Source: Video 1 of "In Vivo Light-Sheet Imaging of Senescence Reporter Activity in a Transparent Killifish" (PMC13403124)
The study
A protocol for imaging living, anaesthetised African turquoise killifish (Nothobranchius furzeri) in a light-sheet microscope. The fish are from a transparent line lacking body pigment cells and carry a GFP reporter for cdkn1a (p21), a gene linked to cellular senescence. The authors describe mounting, imaging and checks on the animal's condition.

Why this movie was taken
It documents a check of vital functions between fluorescence acquisitions. It shows the trunk of a fish 4 days post-hatching, in lateral view, through the microscope's integrated overview camera. The caption does not state the genotype; it is presumably the reporter line. The body was embedded in agarose in a glass capillary, with the head and gills left free, then placed in a chamber of tricaine anaesthetic set to 26 °C. No fluorescent marker is described for this view; GFP is not what is being shown. Single panel, filmed off the system monitor with a smartphone, so screen patterns, a mouse pointer and shifts of the whole picture may come from the recording. Frame interval and scale are not given.

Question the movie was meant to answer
What, if anything, moves within the trunk, where, and what does this indicate about the animal's physiological state?

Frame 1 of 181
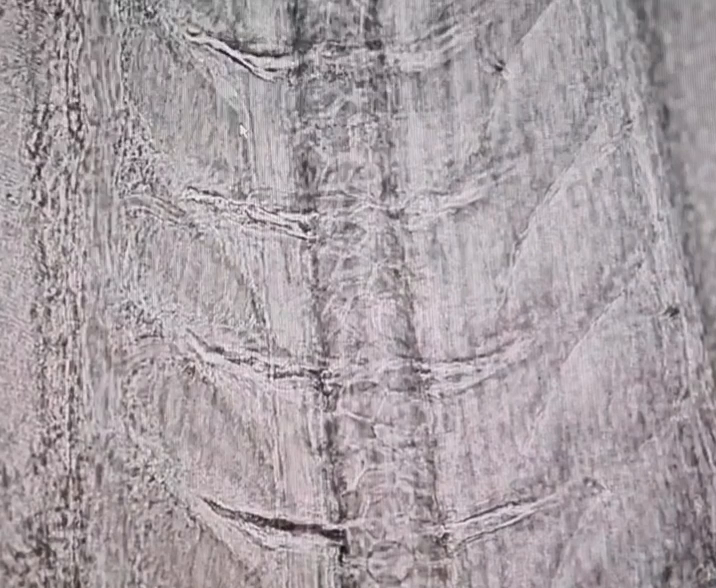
This is the trunk of a young killifish, in which a central rod, most likely the notochord, acts as a flexible, pressurised axis. Large rounded outlines packed between its two dark borders fit vacuolated cells, whose fluid-filled interiors stiffen it. Segmental muscle blocks flank it, their lengthwise striations following the fibres, and the curved lines between blocks are myosepta, the connective-tissue sheets that transmit muscle force to the axis. The septa bend at the axis as in other fish, where the apex usually points headward. Without body pigment, refractive differences alone reveal this anatomy.

In teleosts, the heart drives blood tailward through the dorsal aorta, just ventral to the notochord; intersegmental vessels follow the myosepta, and veins return the blood headward. Flow should therefore appear as red cells travelling along fixed paths. Tricaine blocks voltage-gated sodium channels. In zebrafish larvae, standard doses silence mainly nerves and leave muscle able to contract (PMC4121177), while a double dose slows heart and blood (PMC6737902). The check thus asks whether circulation persists while the body is still.

For now, the blocks, septa and axis look orderly, with no obvious gross damage. A smooth lengthwise channel between granular tissue and the muscle edge, and paired lines along the septa, could be vessels. One still frame establishes neither flow, heartbeat nor immobility.

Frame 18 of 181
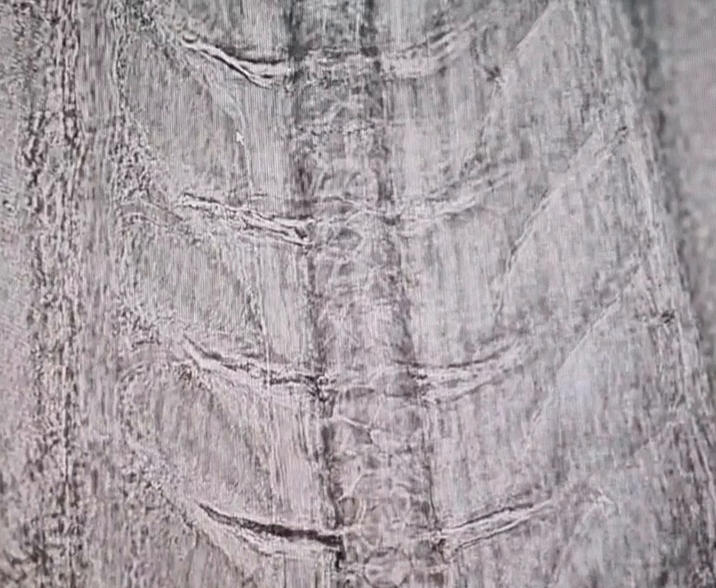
Blood is circulating through the trunk. Red cells stream headward, toward the apex of the septa, along a wide channel at one edge of the muscle; this is probably an axial vein, cardinal or caudal. Cells just beside the notochord run the opposite way, tailward and about twice as fast as those near the vein's edges, as expected of the dorsal aorta. The aorta marks that side of the notochord as ventral. The overview image updates only every three or four frames, so the blood advances in jumps.

Along the second septum from the tail end of the view, cells cross the notochord from the dorsal flank toward the vein, marking an intersegmental vein. Zebrafish have the same plan, with each intersegmental vessel becoming either an artery or a vein (PMC6737902).

The muscle itself stays quiet: no block shortens and the axis does not flex. The slight displacement of the whole scene is shared by the mouse pointer, so it belongs to the recording. Stillness fits tricaine blocking the motor nerves, although agarose restraint or rest could look the same.

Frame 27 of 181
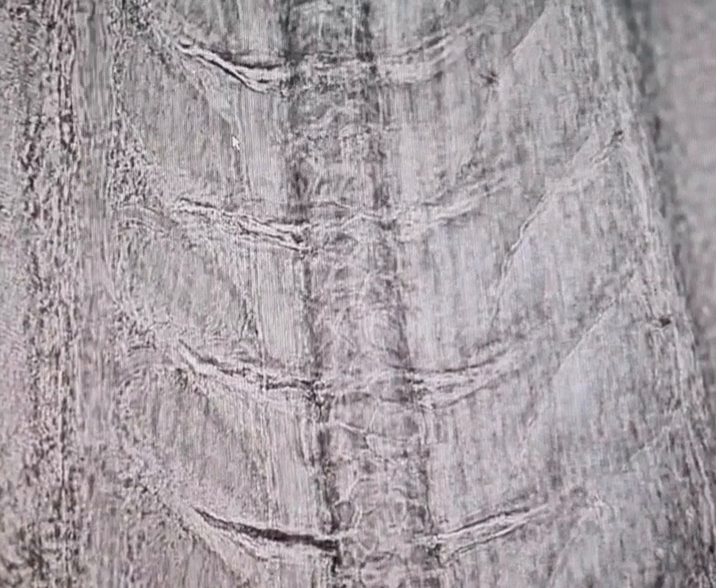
Circulation continues while the body wall rests. Red cells keep moving headward in the wide ventral vein and tailward in the probable aorta, so blood is being both delivered and returned. A narrow lengthwise vessel just ventral to the aorta carries cells slowly enough to follow one by one: each moves headward by only about a tenth of the aortic step before the next image update.

In the dorsal flank, a dark cell pair creeps away from the notochord along the headmost septum, which fits an intersegmental artery. A cell in the second septum moves the other way, toward the notochord and the vein. These opposed directions in separate vessels cannot come from a shift of the picture, which carries all tissue and the mouse pointer together.

The muscle blocks keep their lengths and the myosepta keep their angles at the notochord. The quiet muscle still fits tricaine, restraint or rest, but the moving blood implies that the heart, out of view, is still pumping.

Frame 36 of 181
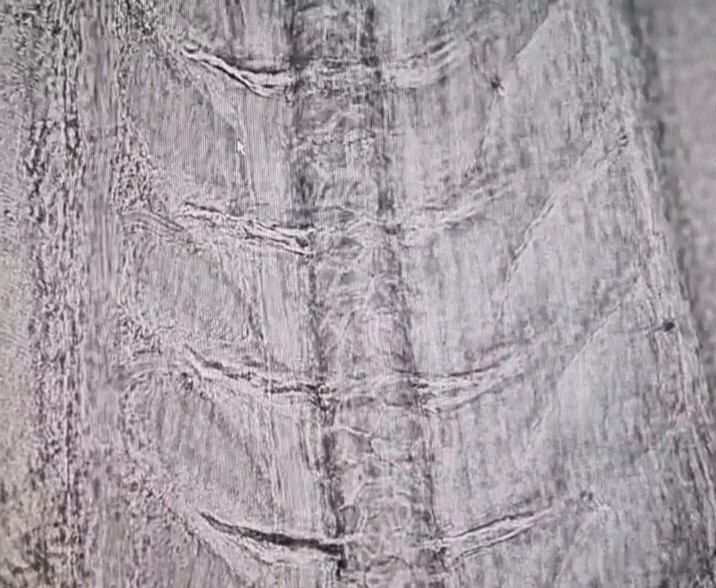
Blood keeps flowing through a mechanically quiet trunk. The probable aorta still carries cells tailward and the ventral vein still carries them headward, at about the same steps as before.

Fine dark streaks change where the second septum crosses the notochord. Along that crossing, texture is carried toward the ventral vein, whereas the neighbouring notochord interior is not carried anywhere, so passing red cells account for at least part of the change. At the dorsal body margin, cells moving outward reach a compact dark mark at the end of another septum, and the mark is darker than at the start of the movie. This fits a vessel that turns out of the plane of view there, with cells crowding the line of sight.

No muscle block shortens, the myosepta keep their curvature and the notochord stays straight. The small drift again carries the mouse pointer along with the tissue. Quiet muscle and continuing circulation together are what a tolerated anaesthesia should look like, although restraint or rest could also keep the body still.

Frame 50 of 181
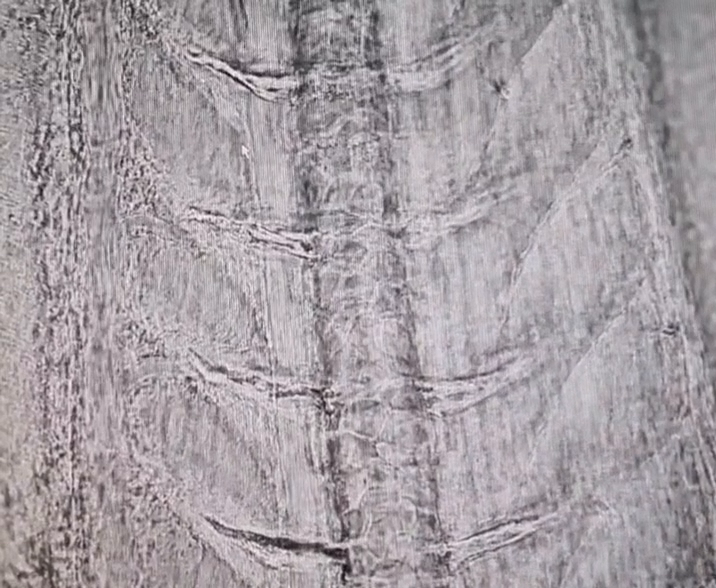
The trunk remains perfused. Red cells continue headward in the wide ventral vein and tailward in the probable aorta, with no stop or reversal. In the dorsal flank, a single dark cell in the second septum advances steadily toward the notochord, so this segment is draining ventrally. Cells in the narrow lengthwise vessel beside the aorta also keep moving headward.

These vessels differ strongly in speed: a cell in the narrow vessel moves only about an eighth as far per image update as one in the aorta. Such a gradient is expected where flow divides into small branches, and slow passage leaves time for exchange with muscle.

The muscle shows no contraction: the blocks keep their proportions and the notochord does not flex. The whole trunk drifts with the mouse pointer, with a smooth, slight change of scale that a small tilt of the phone would produce; a twitch would instead shorten particular blocks. The quiet muscle remains compatible with tricaine, restraint or rest.

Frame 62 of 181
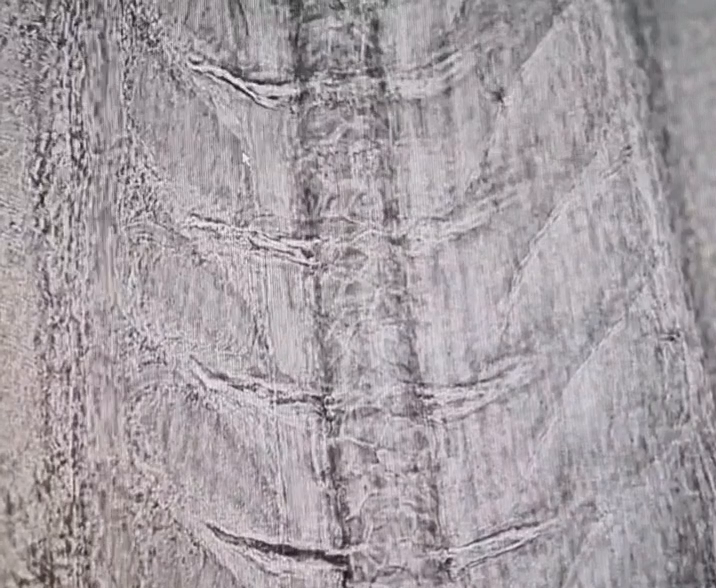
Circulation persists and the trunk muscle stays relaxed. The ventral vein and the probable aorta keep their opposite directions. In the dorsal flank of the headmost septum, a fresh pair of dark cells appears and moves away from the notochord, while the cell followed in the second septum is still heading toward it. Neighbouring segments thus carry blood in opposite directions, as expected of an intersegmental artery and an intersegmental vein.

The granular tissue flanking the vein does not travel with the blood, so it is a fixed tissue rather than part of the stream. Some fine grain across the notochord alters too, but it goes nowhere and is probably compression in the recording.

No block shortens, the myosepta keep their curves and the notochord stays straight, and tissue and mouse pointer shift together. The continuing flow means that whatever keeps the body still, tricaine, agarose or rest, has not stopped the heart.

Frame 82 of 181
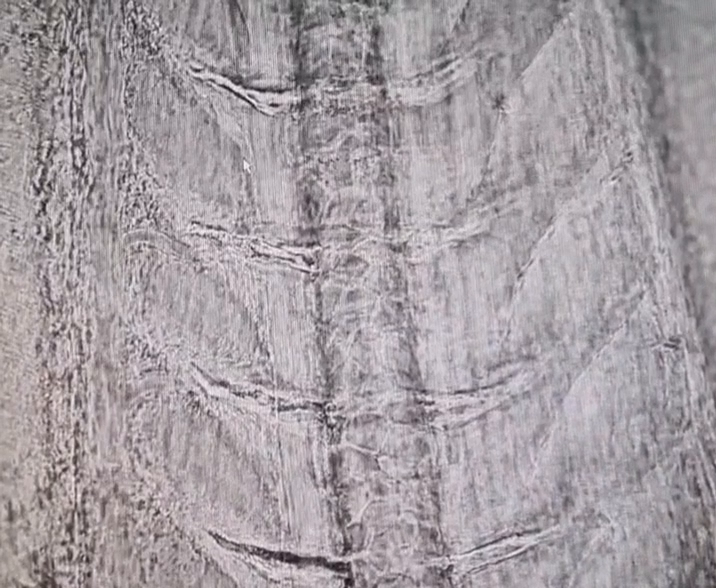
Blood keeps moving and a new stretch of vessel becomes readable. Along the dorsal part of the third septum, dark and light bands of blood enter and creep away from the notochord, so this segment is supplied outward, like an artery. Its neighbour, the second septum, still drains toward the ventral vein. The headmost septum's cell pair also keeps moving outward.

The ventral vein continues headward and the probable aorta tailward, with about the same steps as before. No sustained local to-and-fro movement of tissue stands out beside the aorta, so the pulse that drives this flow is too small, or too coarsely sampled by the overview image, to give a heart rate.

The muscle blocks keep their lengths and the myosepta keep their curves where they meet the notochord. The small displacement of the tissue matches that of the mouse pointer. The body wall is inactive while the circulation is active.

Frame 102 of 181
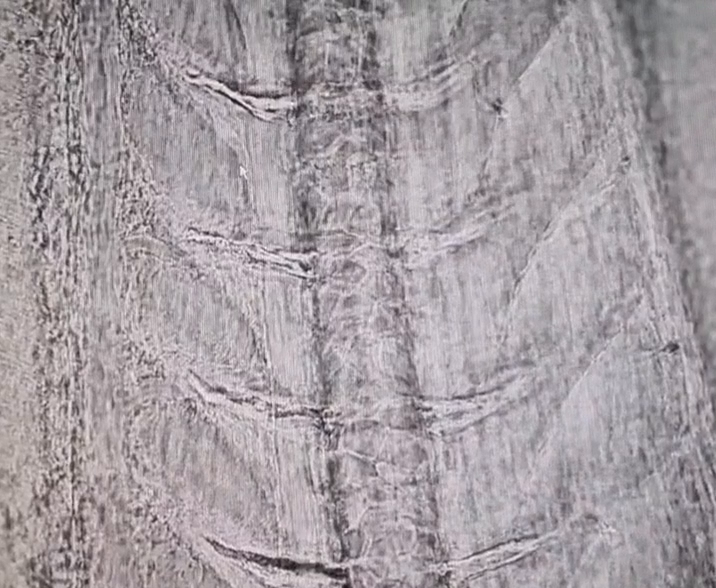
Circulation continues, and red cells in the narrow vessel beside the aorta move faster, advancing about seven-tenths farther per image update than in the previous stretch. The ventral vein keeps its step, so this looks like a local redistribution among small branches rather than a change in overall flow, though I cannot see its cause.

In the dorsal flank, cells run outward along an oblique vessel toward the body margin. A small dark mark at the outer end of a neighbouring septum becomes more compact and darker late in the interval. Cells have been reaching this mark along its septum, so it is probably a site where a vessel turns out of the plane of view and blood gathers along the line of sight, though some fixed dark tissue may also lie there.

No block shortens and the notochord stays straight; trunk and mouse pointer drift together. The quiet muscle still cannot separate tricaine's effect from restraint or rest, but the animal is clearly perfused.

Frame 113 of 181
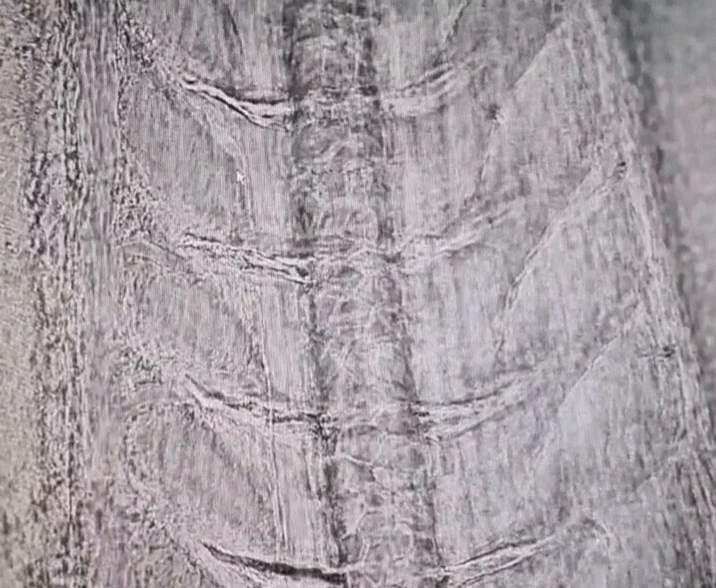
Red cells keep circulating and the trunk muscle stays inactive. Blood continues headward in the ventral vein and tailward in the probable aorta, and bands of blood creep outward along the dorsal part of the third septum. The narrow vessel beside the aorta slows somewhat, and one dark cell there can be followed headward through the interval.

The compact mark at the outer end of one septum becomes paler, while a similar mark at the neighbouring septum's end is slightly darker. Both lie at the ends of paths along which cells move outward, and both change when the camera image updates, unlike the muscle around them. Varying numbers of red cells in a vessel seen end-on would do this. Within the notochord, a rounded outline beside a septal crossing becomes clearer late in the interval while its neighbours stay in place; nothing moves along it, so the recording has probably redrawn an existing boundary.

The blocks hold their lengths and the notochord does not bend, with tissue and mouse pointer drifting together.

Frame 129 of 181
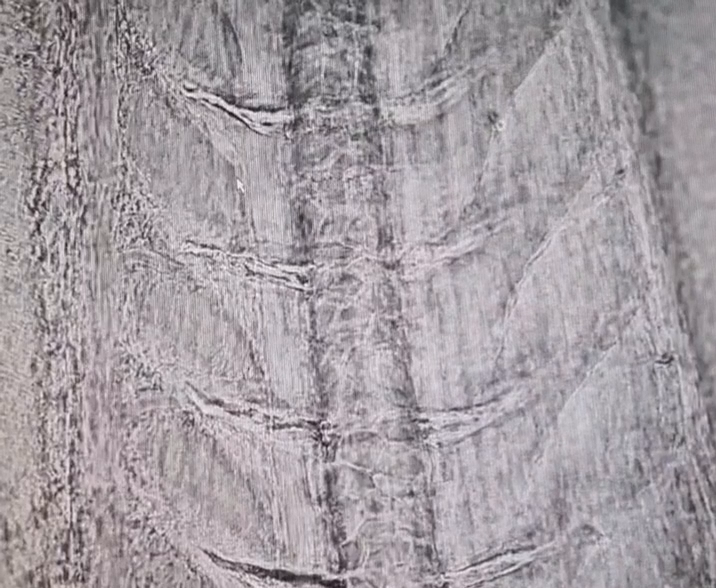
Perfusion continues through a still trunk. In the narrow vessel beside the aorta, a dark cell advances headward more slowly than before, and the bands in the dorsal part of the third septum continue outward in single file. The ventral vein keeps almost the same step, so the slowing is local to a small branch and not a failing circulation.

Blood in the second septum still crosses the notochord toward the vein. Inside the notochord, the rounded outline beside the septal crossing loses its clarity while neighbouring outlines keep their places, which again favours a boundary redrawn by the recording over a vacuolated cell changing shape. The marks at the outer ends of the oblique septa sharpen and soften at fixed sites, as expected where cells pass through a bend in a vessel.

No muscle block shortens, no myoseptum changes its bend, and tissue and mouse pointer shift together. The quiet stretch is longer without separating tricaine's effect from restraint or rest.

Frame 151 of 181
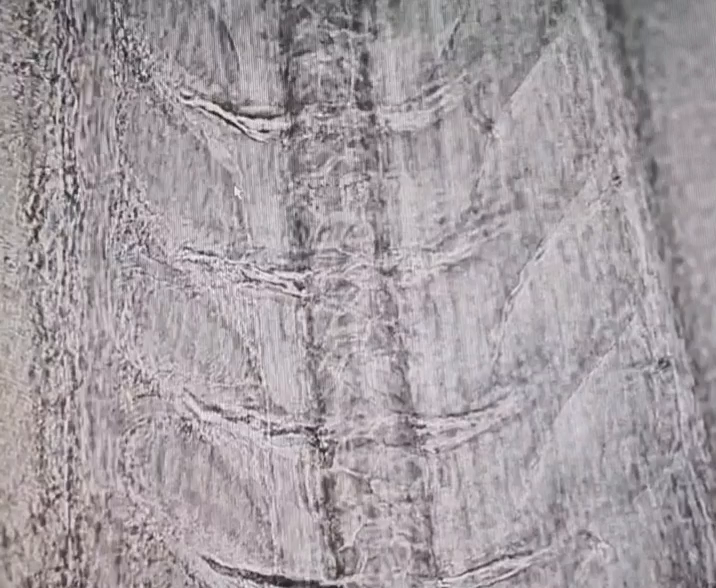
Circulation continues, with its slowest branch now slower still. Cells in the narrow vessel beside the aorta advance by only about a third of their fastest earlier step, yet they keep moving headward, and both the ventral vein and the probable aorta flow on as before. In the dorsal flank, cells again move outward along the headmost septum.

The star-like mark at the dorsal end of a vessel from the tailmost septum in view darkens and pales irregularly without leaving its place. Cells move down a short limb toward it, and its changes coincide with updates of the camera image while nearby muscle stays the same. A vessel turning toward or away from the viewer there would darken in place as red cells pass. A fixed dark element, such as residual pigment, may contribute to its lasting core.

No block shortens, the myosepta keep their bends and the notochord stays unflexed. The slightly uneven drift accompanies movement of the mouse pointer and does not resemble a contraction.

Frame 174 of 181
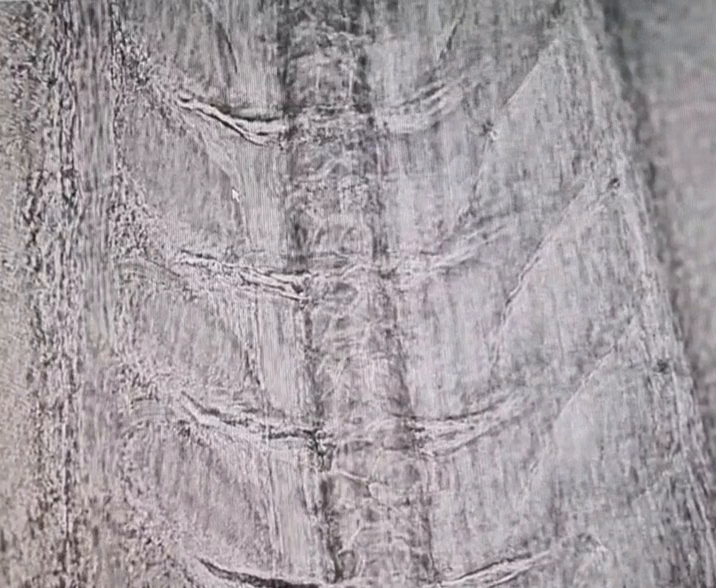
The fish remains perfused as the movie nears its end. The ventral vein carries cells headward and the probable aorta carries them tailward. The second septum still drains across the notochord toward the vein, and the dorsal part of the third still carries blood outward. A dark train of cells passes headward along the narrow vessel beside the aorta, now slightly faster than in the previous stretch.

The star-like mark stays at the same site and varies in darkness, ending paler. Its constant position fits a fixed vessel bend or junction, and its varying darkness fits different numbers of red cells passing through it.

No block shortens, the myosepta keep their bends and the notochord stays unflexed, with the same probable vacuolated cells between its borders. Body stillness is expected under tricaine, although agarose restraint or rest could contribute. The flow, rather than the quiet muscle, shows that the circulation is working; it does not give a heart rate.

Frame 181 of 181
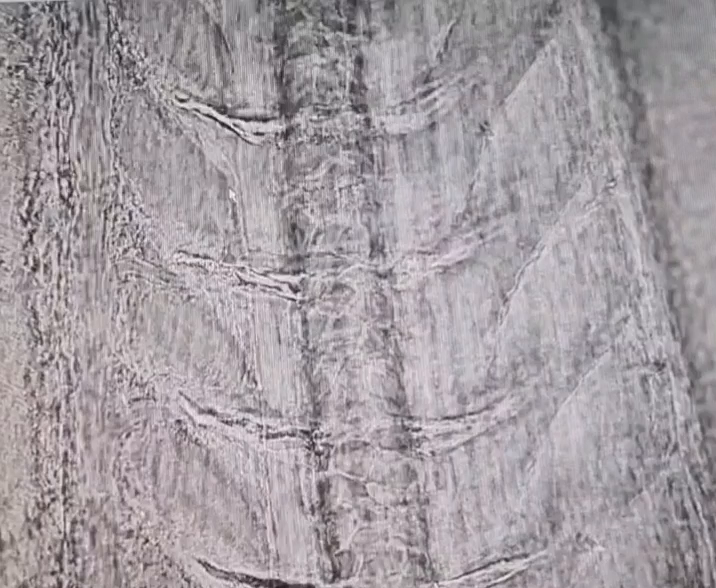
Blood is still moving at the end. Over the last few image updates, cells advance headward in the ventral vein and in the narrow vessel beside the aorta, tailward in the probable aorta, and outward along the dorsal part of the third septum. The directions match those at the start, so no vessel that can be followed has stopped or reversed.

The star-like mark stays at its site but is pale. Fine texture also changes across the whole trunk, including inside the notochord; a change shared by all tissues is probably the recording refreshing and should not be read as blood.

No block shortens, the myosepta keep their bends and the notochord does not flex; the tissue again moves with the mouse pointer. Across the movie, then, the body wall is quiet while the circulation runs continuously, as a well-tolerated anaesthesia should look. The heart is out of view, but sustained flow through arteries and veins implies that it is beating; its rate cannot be read here.

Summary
The trunk of this young killifish is built around a probable notochord, whose fluid-filled vacuolated cells would make it a stiff, flexible rod. Segmental muscle blocks pull on it through the myosepta. Blood circulates through this tissue throughout the movie. Red cells run tailward in the probable dorsal aorta, just ventral to the notochord, and headward in a wide vein along the ventral muscle edge. Per image update, aortic cells move about 0.4 notochord widths and cells near the vein's edges about 0.2. Vessels along the septa link the two. The second septum from the tail end of the view carries blood across the notochord to the vein; the dorsal parts of the third and headmost septa carry it outward.

From frame 1 to frame 181 the body wall stayed quiet. No block shortened and the notochord did not flex; the whole trunk drifted with the mouse pointer, so that displacement belongs to the recording. Flow in the vein kept a nearly constant step, while a narrow vessel beside the aorta sped up around frames 82 to 102 and slowed by frames 129 to 151. The overview image updates every three or four frames and the frame interval is unknown, so absolute speeds cannot be given.

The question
Blood moves within the trunk. It moves in fixed vessels, in opposite directions in the probable artery and vein, from the first frames to the last, while muscle and notochord between them stay still. This shows that the fish is alive and perfused under anaesthesia, and implies that the heart, out of view, is pumping. No stop or reversal was found in the main vessels.

The quiet muscle fits tricaine, which in zebrafish larvae at standard doses acts mainly on nerves and leaves muscle able to contract (PMC4121177), although agarose restraint or rest could contribute. Heart rate, absolute blood speed and depth of anaesthesia cannot be read here. The vessel names rest on position and flow direction, not on a vessel label.

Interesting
1. Compact dark marks recur at the dorsal ends of the oblique septa and of a vessel from the tailmost septum (frames 1, 36 and 129). Red cells move toward them, and their darkness varies in place. They are probably bends or junctions where vessels leave the plane of view; residual pigment or connective tissue may add a fixed core. I am moderately confident. Focal stacks with an endothelial reporter would distinguish these.

2. The probable notochord still has large rounded outlines between its borders, without obvious vertebral constrictions (frames 1 and 129). The axis may therefore still rely largely on cell turgor. I am moderately confident; early mineral could be invisible here. Membrane dye with alizarin red or calcein would show vacuolated cells and any mineralised rings.

3. Neighbouring intersegmental vessels carry blood in opposite directions, and the third septum seems to carry it outward dorsally but toward the vein ventrally (frames 1 to 181). In zebrafish, each such vessel becomes either an artery or a vein (PMC6737902), so the third septum may hold two overlapping vessels, perhaps one from each side of the body. I am confident of the directions in the dorsal flank, less so of the ventral part. Optical sections with arterial and venous reporters and high-speed imaging would test this.

